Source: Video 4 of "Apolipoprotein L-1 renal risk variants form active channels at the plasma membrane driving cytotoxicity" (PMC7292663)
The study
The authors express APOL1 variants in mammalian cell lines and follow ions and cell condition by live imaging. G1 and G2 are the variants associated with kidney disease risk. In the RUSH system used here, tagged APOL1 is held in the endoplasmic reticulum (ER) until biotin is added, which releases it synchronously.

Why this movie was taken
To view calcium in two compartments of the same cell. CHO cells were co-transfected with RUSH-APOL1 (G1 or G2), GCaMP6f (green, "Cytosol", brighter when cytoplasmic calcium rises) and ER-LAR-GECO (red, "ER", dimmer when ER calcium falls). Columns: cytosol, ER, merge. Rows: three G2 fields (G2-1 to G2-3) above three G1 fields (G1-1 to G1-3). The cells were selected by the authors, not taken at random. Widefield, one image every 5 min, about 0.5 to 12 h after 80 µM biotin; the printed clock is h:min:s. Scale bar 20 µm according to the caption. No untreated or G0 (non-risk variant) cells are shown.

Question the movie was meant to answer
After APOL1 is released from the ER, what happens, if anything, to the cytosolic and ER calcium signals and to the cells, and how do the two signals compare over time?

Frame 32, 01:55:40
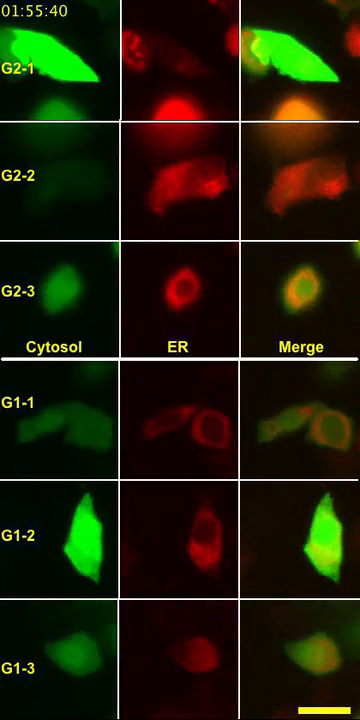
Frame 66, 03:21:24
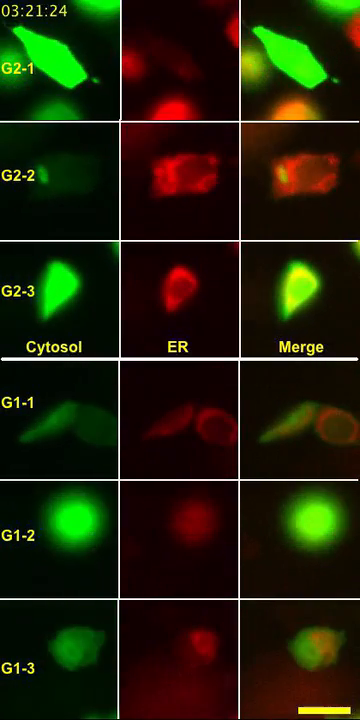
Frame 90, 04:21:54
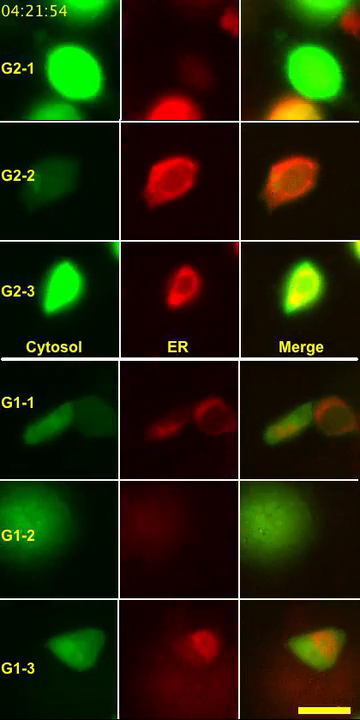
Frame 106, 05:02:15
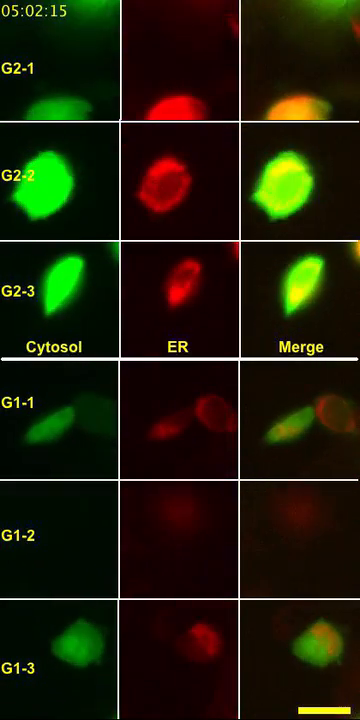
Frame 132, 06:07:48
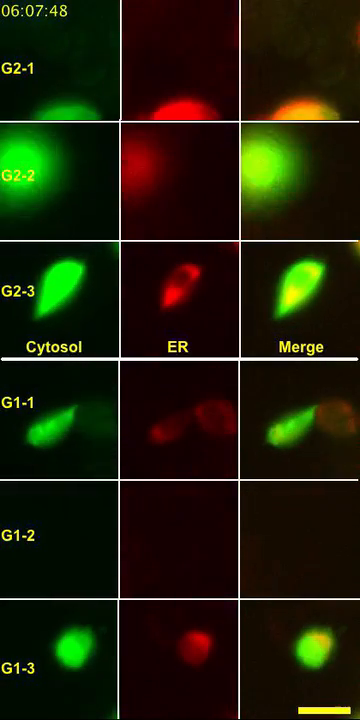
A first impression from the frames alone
Cytosolic calcium overloads while the ER calcium signal stays level or rises slightly. Frames: GCaMP6f climbs to clipping and does not fall back, while LAR-GECO keeps a perinuclear ring. Summed LAR-GECO rises about 15% in G2-3 and stays level in G2-2. Knowledge: store release should dim an ER sensor, but LAR-GECO half-saturates far below resting ER calcium, so a partial loss could be hidden. Inference: entry across the plasma membrane dominates, and SERCA may be pumping some of the load into the ER. GCaMP6f spill-over could explain the small LAR-GECO rise. This is the movie's main result, and it conflicts with reports that name the ER as the source in G1-expressing cells.

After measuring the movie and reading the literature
Cell calcium floods before the internal store empties
In both cells named, which make a kidney-risk form of APOL1, calcium in the cell body rises and stays high while the sensor in the main internal store does not dim during the rise; the paper itself plots this as its result, and two other cells in the movie are less clear.

First, what is missing: no calcium-free, low-affinity-sensor or bleed-through test exists here, so the source of the calcium is inferred, not seen.

APOL1 risk variants make cells take on calcium, swell and burst. If the endoplasmic reticulum were emptying into the cytoplasm, its sensor should dim as the cytoplasmic sensor brightens.

In both named cells it does not. In G2-3, cytosolic signal climbs about 2.4-fold on a clipped display between roughly 2.1 and 3.2 h while summed LAR-GECO rises 13%, reaching 25-30% above start near 4 h. G2-2 is cleaner: cytosolic signal jumps about fivefold in 20 minutes and summed LAR-GECO keeps a ratio of 1.00. Scaling that signal to mimic the paper's thapsigargin response returned 0.72, so such a loss would show. G2-2 red then falls from frame 107, together with edge sharpness, as the cell rounds out of focus.

Across the movie the level ER signal holds in 4 of 6 cells by summed signal. Two lean the other way: a core region of G2-1 dims 19-27%, and G1-1 loses 17% in sum and 31% in its brightest fifth, against 7-10% in its neighbour. Swelling and spreading could dilute both. The paper's traces for these two cells stay near or above zero.

The interpretation is partly supported. The rise needs release from the ER and a risk variant, and lower external calcium protects cells, but those experiments measured death. The sensor is blunt: with Kd 24 uM and Hill 1.3, an assumed resting 500 uM could halve with 2.4% dimming. The movie argues against a large discharge, not a moderate one.

SERCA loading is a weak account of the G2-3 rise: the same model gives about 1% brightening for 50% more ER calcium. Spill-over is weak too, since G2-2's jump added almost no red. Cell shape or focus is likelier, as footprint shrank and nuclear-area signal rose early, but most of the summed gain came with the jump, so this is unproved.

In G2-3 the ER signal later falls to about 63% of start by 12 h, with the ER in a clump. One cell cannot separate store emptying from bleaching, swelling or focus.

None of this is new. Figure 4 figure supplement 2 plots these cells under a title saying the influx is not due to ER release. The conflict is also in print: PMC10904047 found ER depletion in G1 cells with another sensor and inhibitors, and disputes the source paper.

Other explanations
1. ER release is a main source, hidden by the sensor or by cell choice (about 25%). For: PMC10904047 measured depleted ER with D1ER in G1 T-REx-293 cells and prevented the rise with IP3R plus RyR inhibition; G2-1 and G1-1 here. Against: the fivefold jump in 20 min in G2-2 with ER ratio 1.00, and plateaus lasting hours. These are 6 selected cells.
2. SERCA loads entering calcium into the ER and causes the G2-3 rise (about 15% as its cause). Against: at 300-800 uM rest a 50% rise in ER calcium gives only +0.4 to +1.3%, so +13-30% needs an unusually low resting level. G2-2 and G1-2 show no rise at onset.
3. GCaMP6f spill-over makes the G2-3 rise (about 10%). Against: red added per display unit of green is 0.001 in G2-2 and negative in G1-2, against 0.099 in G2-3. Assumes equal display scaling and no cancelling ER loss; no single-sensor control.
4. Shape, focus, pH or continuing expression make the G2-3 rise (about 50%). For: the ER footprint shrank (1505 to 1275 px) and signal over the nucleus rose (52 to 90) by 2.35 h, mostly before the cytosolic jump; LAR-GECO is pH sensitive. Against: the sum itself rose only 5% by 2.1 h and most of the gain came with the jump. Not proved.
5. Bleaching or drift. The G1-1 neighbour loses about 10% early, then stays roughly level to 6 h: too small to hide a thapsigargin-like change, but it is one cell.

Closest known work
Nearest: PMC7292663 (source paper, opened): same cells, same result, same conclusion, so nothing is left as new in the observation. PMC10904047 (opened): same cytosolic rise in G1 cells, but names the ER as principal source via PLC-IP3R/RyR, using D1ER, thapsigargin and inhibitors in T-REx-293; it disputes the source paper in print and reports no effect of a store-operated entry inhibitor (data not shown). PMC4214425 (opened): LAR-GECO1 properties; thapsigargin lowers ER-LAR-GECO1 by 0.46-0.58; paired GCaMP/LAR-GECO imaging with ER fall and SERCA-dependent recovery, no APOL1. Searches in checks gave nothing closer in titles or abstracts.

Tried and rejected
Mean LAR-GECO inside a GCaMP mask falls as the mask grows with green glow (G2-3 x0.85, G1-2 x0.91, G1-3 x0.89, G1-1 x0.59), so sums in a dilated mask were preferred; the means are reported because they go against a level ER. The G2-1 sum was rejected for neighbour contamination and replaced by a core region, which falls. The G2-2 bump near 2 h coincides with haze from an out-of-focus cell (panel sum 351k to 426-439k), so not read as ER filling. Spill-over was tested with the G2-2 step and not supported. The late G2-3 fall was not promoted: no same-field bleach reference. A first segmentation script failed and was rerun.

